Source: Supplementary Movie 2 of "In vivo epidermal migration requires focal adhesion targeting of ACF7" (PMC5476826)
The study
The authors work on ACF7, a large protein that can link microtubules and F-actin. They grow skin from cultured mouse keratinocytes on decellularised dermis, graft it onto nude mice, wound the grafts and image the epidermal cells in the living animal.

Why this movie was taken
It shows grafted skin made from ACF7 knockout cells (label KO) after wounding; Supplementary Movie 1 is the wild-type counterpart. The cells carry a histone H2B fluorescent marker, so each bright spot is a cell nucleus, shown in grey. The text says H2B-RFP, though one figure legend says H2B-GFP. Single panel, multiphoton microscopy, one frame per minute for 30 min; the printed clock runs from 00:00 to 00:30, read here as hours and minutes to match the caption. The time since wounding is not given for this movie, no scale bar is shown, and the wound edge and the direction of the wound are not marked in the frames.

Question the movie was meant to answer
How, if at all, do epidermal cells without ACF7 move in wounded skin, in speed, direction and coordination with one another?

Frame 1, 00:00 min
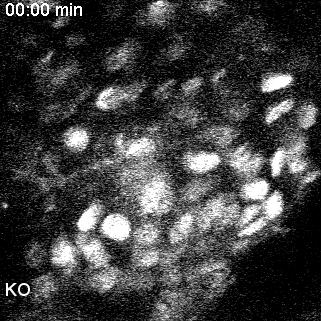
These are keratinocytes without ACF7 in a wounded skin graft on a living mouse, seen only through histone H2B in their nuclei. In healthy epidermis, basal keratinocytes hold the matrix through integrin adhesions and their neighbours through cadherin junctions and desmosomes. After wounding, they loosen and rebuild those adhesions and advance as a connected sheet. In earlier work on cultured keratinocytes, ACF7 guided microtubules along F-actin to focal adhesions and helped those adhesions disassemble; without it, adhesions persisted and migration slowed. The movie asks whether that defect appears in living tissue as slower, less directed or less coordinated movement, with nuclear displacement standing in for cell movement.

At this moment the knockout cells still form a populated tissue, with round and oval nuclei at many brightnesses, probably reflecting differences in depth and H2B level. The tissue borders a nucleus-free area, possibly the wound, though it could also be tissue outside the focal plane. Several nuclei beside it are narrow and lie roughly along the border, which suggests stretched, compressed or tilted cells rather than cells pointing into the gap. Nuclear shape alone does not reveal migration direction, so this frame sets the starting positions; speed and coordination remain unknown.

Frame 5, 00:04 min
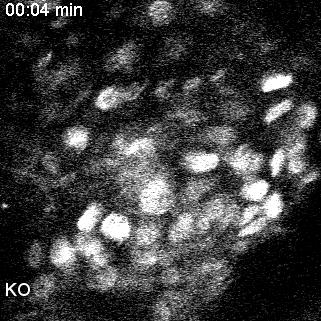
The knockout cells largely hold their places over these four minutes. The bright nuclei keep the same neighbours and spacing, and those beside the nucleus-free area neither advance into it nor draw back together. No cell visibly slips past another, so there is neither a moving sheet nor individual wandering to measure yet.

A few dimmer nuclei in the middle and lower part of the tissue become rounder, patchier or better outlined, but they stay in place; small shifts in imaging depth explain this better than changes in chromatin or cell shape.

This stillness would fit adhesions that turn over too slowly without ACF7, but it is weak evidence. Migrating keratinocytes in other settings often cover only a few micrometres or less in four minutes, a fraction of a nucleus, so even normal cells might seem nearly stationary. H2B also cannot show whether their edges are protruding or their adhesions are changing.

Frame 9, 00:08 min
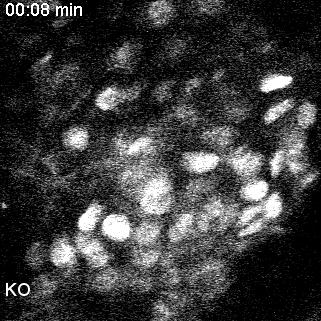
The knockout keratinocytes remain essentially in place for a second four-minute stretch. Nuclei deep in the tissue and those along the nucleus-free border keep their positions and neighbours, with any shift much smaller than a nucleus. If these nuclei are about 8 to 10 µm across, typical of keratinocytes, net in-plane movement is probably no more than a micrometre or two in eight minutes. That makes fast migration unlikely here but leaves room for slow crawling of several micrometres per hour.

The border cells do not separate from those behind them, as they might if they were leading an advance. Persistent matrix adhesions could hold both groups still, but so could intact cell junctions or a wound stage before migration starts. If the frames were aligned to correct for animal motion, a uniform drift of the whole sheet would also be hidden. The changing texture of the dim nuclei fluctuates from minute to minute, so it does not indicate chromatin remodelling or cell rearrangement.

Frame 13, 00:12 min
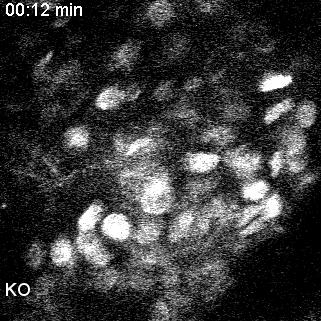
The knockout keratinocytes still hold their arrangement after twelve minutes. Cells at the nucleus-free border and deeper in the tissue keep the same neighbours, without a shared advance or any cell slipping past another. With the nuclear size assumed earlier, in-plane movement of more than about 2 µm would probably show by now, so these cells are probably moving at under roughly 10 µm per hour relative to one another. That fits slow adhesion turnover without ACF7, but not uniquely, since slow normal migration would also fit.

The large nucleus in the middle of the tissue gains a brighter, slightly oblique patch in its upper half, while its outline stays put. A second nucleus partly overlapping it in this layered epithelium, brought into focus by a small depth change, is the likeliest cause. Mitotic chromatin would condense throughout the nucleus, so this is not evidence of division. A few dim nuclei in the lower tissue and in the upper row are also fainter than at the start, in the same places, which fits the same slow change in depth.

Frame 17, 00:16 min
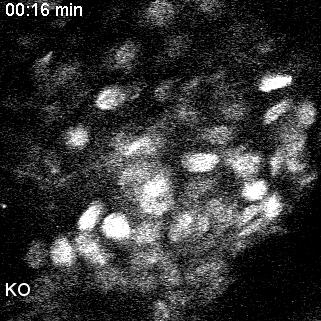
The knockout keratinocytes remain almost stationary relative to one another after 16 minutes. The compact, bright nuclei keep their spacing, and the elongated nuclei along the nucleus-free border do not advance into it. With the same assumed nuclear size, a typical nucleus has shifted only about 0.5 µm since the start, or roughly 2 µm per hour at most. The cells nearest the border have drifted by about that much along it and slightly back from it, while those on the far side have hardly moved. Such a small shift could be tissue settling or animal motion as easily as cell behaviour. Slow adhesion turnover without ACF7 would fit the stillness, but only the wild-type movie can show whether this is unusually slow.

Several dim nuclei, low in the tissue and in the row beside the upper-left bright nucleus, have lost up to about half their H2B signal since the start without leaving their places. They are probably slipping out of the optical plane, since cells do not lose histone this fast. The central nucleus keeps its brighter upper half and does not condense or split, so overlapping nuclei remain likelier than division. With so little displacement, stillness shared by neighbours cannot be read as coordinated migration.

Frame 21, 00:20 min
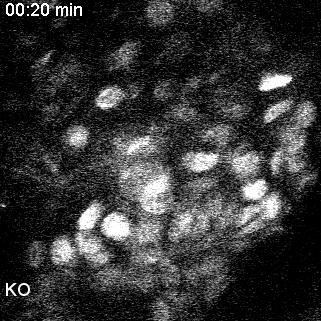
The knockout keratinocytes still show no migration into the nucleus-free area after 20 minutes: cells at its border and deeper in the tissue keep their neighbours and spacing. With the same assumed nuclear size, the typical net shift is under 1 µm, which keeps relative in-plane speed near or below about 2 to 3 µm per hour. The compact, bright nuclei stay in view, but several dimmer ones have faded in place, so a slow vertical shift of the tissue through the optical plane is likely. Adhesions that persist without ACF7 could hold the cells this way, but H2B cannot separate that from firm cell junctions or a quiet stage of healing.

In the central pair, the brighter patch is an oblique, elongated body over a rounder, dimmer nucleus whose lower edge is clear. That strengthens the reading of two overlapping nuclei over division. The two narrow nuclei at the border still lie side by side with a dark gap between them, and the outer one has dimmed by about a third since the start. It has not moved toward the gap, so its fading probably reflects depth or tilt, and neither nucleus shows a cell starting to advance.

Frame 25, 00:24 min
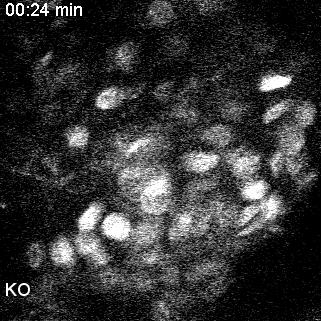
The knockout keratinocytes stay locked in the same arrangement through 24 minutes, with no advance at the nucleus-free border and no exchange of neighbours deeper in. With the nuclear size assumed earlier, a typical nucleus is still less than 1 µm from its starting place, so relative speed is probably near or below about 2 µm per hour. The cells therefore show no travel with a clear direction, and persistent adhesions without ACF7 remain only one possible cause of the stillness.

The two narrow border nuclei keep their places side by side and still lie along the border. The outer one keeps dimming gradually, as do the inner part of the tissue's faintest nuclei, while the gap between the pair stays open. A steady loss of signal without displacement fits slow tilt or depth change, with some bleaching possible, better than a cell retracting or dying. In the central pair, the oblique body keeps its position over the rounder nucleus and neither condenses further nor separates, so overlap remains the better reading.

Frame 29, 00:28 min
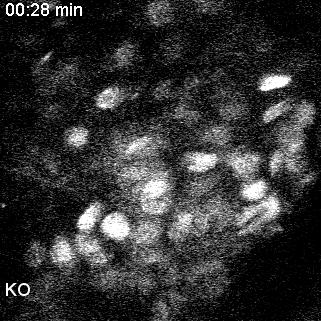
The knockout keratinocytes remain nearly fixed relative to one another after 28 minutes. Compact nuclei, border nuclei and deeper nuclei keep their neighbours, and none advances into the nucleus-free area. With the nuclear size assumed earlier, a typical net shift is about 0.8 µm, or under 2 µm per hour. In scratch wounds of living mouse skin, basal keratinocytes near the edge move at a median of about 3 µm per hour, whereas suprabasal cells hardly move and entry into the wound bed is delayed for about 20 hours (PMC7723264). At that basal pace a cell would cover about 1.5 µm here, so these cells are slower than active basal cells. Adhesions that turn over too slowly without ACF7 would explain this, but so would a suprabasal layer or a quiet wound stage.

The small drift that does occur is greatest near the border, where nuclei have moved just under 1 µm, partly along the border and partly back from it. The central pair keeps its oblique upper body and rounder lower nucleus at the same distance, with a darker cleft between them. Nearly half an hour without separation further weakens division as an explanation, since a cell already in mitosis would often have reached anaphase by now.

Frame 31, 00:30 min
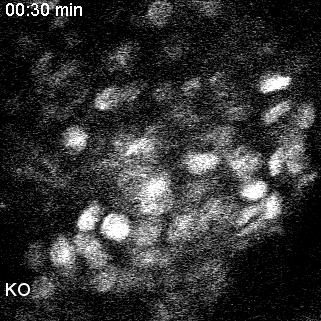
The knockout keratinocytes end the half hour almost where they began. Bright nuclei keep their neighbours, and border cells still lie along the nucleus-free area without entering it. With the nuclear size assumed earlier, the typical net shift is about 0.6 µm, or between 1 and 2 µm per hour, too little to assign a direction or judge coordination.

Several dim nuclei reappear together in a single step in the last minute, beside the upper-left bright nucleus and along the lower tissue, while the cleft in the central pair partly fills. They lie where dim nuclei lay at the start, some almost as bright. Such scattered, simultaneous changes fit a small shift in imaging depth through layered epidermis, not cells arriving, dividing or fusing. The return also shows that much of their earlier fading was not bleaching.

Slow turnover of persistent matrix adhesions remains a plausible brake, since cells lacking ACF7 fail to guide microtubules to focal adhesions and those adhesions become stabilised (PMC8012552). Firm cell junctions, a suprabasal layer or a quiet wound stage could also explain the stillness. Labelled adhesions and microtubules could test the mechanism.

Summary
After wounding, keratinocytes normally crawl as a connected sheet, repeatedly building and releasing matrix adhesions while cell junctions hold neighbours together. ACF7 guides microtubules along F-actin to focal adhesions and promotes their turnover, so its loss stabilises adhesions and slows migration (PMC8012552). In this graft, the knockout cells, followed by their H2B-labelled nuclei, stayed almost in place from 00:00 to 00:30. Cells kept their neighbours, and those beside the nucleus-free area did not enter it. If nuclei are 8 to 10 µm across, a typical nucleus ended about 0.6 µm from its start, and typical speed was below about 2 µm per hour. No division was seen.

Several dim nuclei faded gradually, much of it by 00:16, and returned in one step at 00:30 in their starting places. Those that seemed to appear in the last minute were therefore almost certainly original cells coming back into focus, which supports a reversible depth change. Slow adhesion turnover could explain the stillness, but the movie shows neither adhesions nor the cytoskeleton.

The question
The movie answers this partly. On speed the answer is fairly clear: over 30 minutes the knockout cells show almost no relative movement, with no excursion in between. In the authors' wild-type movie, all tracked nuclei travel the same way, about 10 µm in the first 16 minutes on the same assumed scale, then slow. Knockout cells given back ACF7 also move together, about 7 to 8 µm in 30 minutes, while those given the Y259F mutant move only about 2 µm. These contrasts suggest that the stillness belongs to losing ACF7 function. They are single fields, however, without matched wound stage, depth or distance from the edge, and the shared movement may include tissue drift. The wild-type pace far exceeds the median of about 3 µm per hour reported for basal cells near mouse scratch wounds, where suprabasal cells hardly move (PMC7723264). For the knockout cells, direction and coordination cannot be judged: displacements are too small, the wound direction is unmarked, and shared stillness is not coordinated migration. Common drift may have been removed by alignment, and slower crawling could be missed.

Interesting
First, narrow nuclei lie along the nucleus-free border throughout, while many deeper nuclei are rounder. Tension or crowding along an edge could align these cells, though tilted nuclei are possible. I am moderately sure of the alignment but not its cause. Three-dimensional stacks with F-actin and phospho-myosin labels, plus laser cuts, would test for tension.

Second, compact, bright nuclei persist among larger, dimmer ones. They could differ in layer, differentiation, chromatin compaction or H2B expression. The contrast is clear, its meaning uncertain. Depth-resolved imaging with a DNA dye and keratin 14 and keratin 10 staining would separate these.

Third, nuclei near the gap drift slowly by up to about 0.8 µm by 00:28, partly along the border and partly back from it, while those across the tissue move less. Some of the difference is undone at 00:30, when the depth changes. This could be slight tissue recoil, but focus drift through tilted tissue or animal motion is as likely, and my confidence in its cause is low. Longer three-dimensional tracking against matrix landmarks, in both genotypes, would decide.

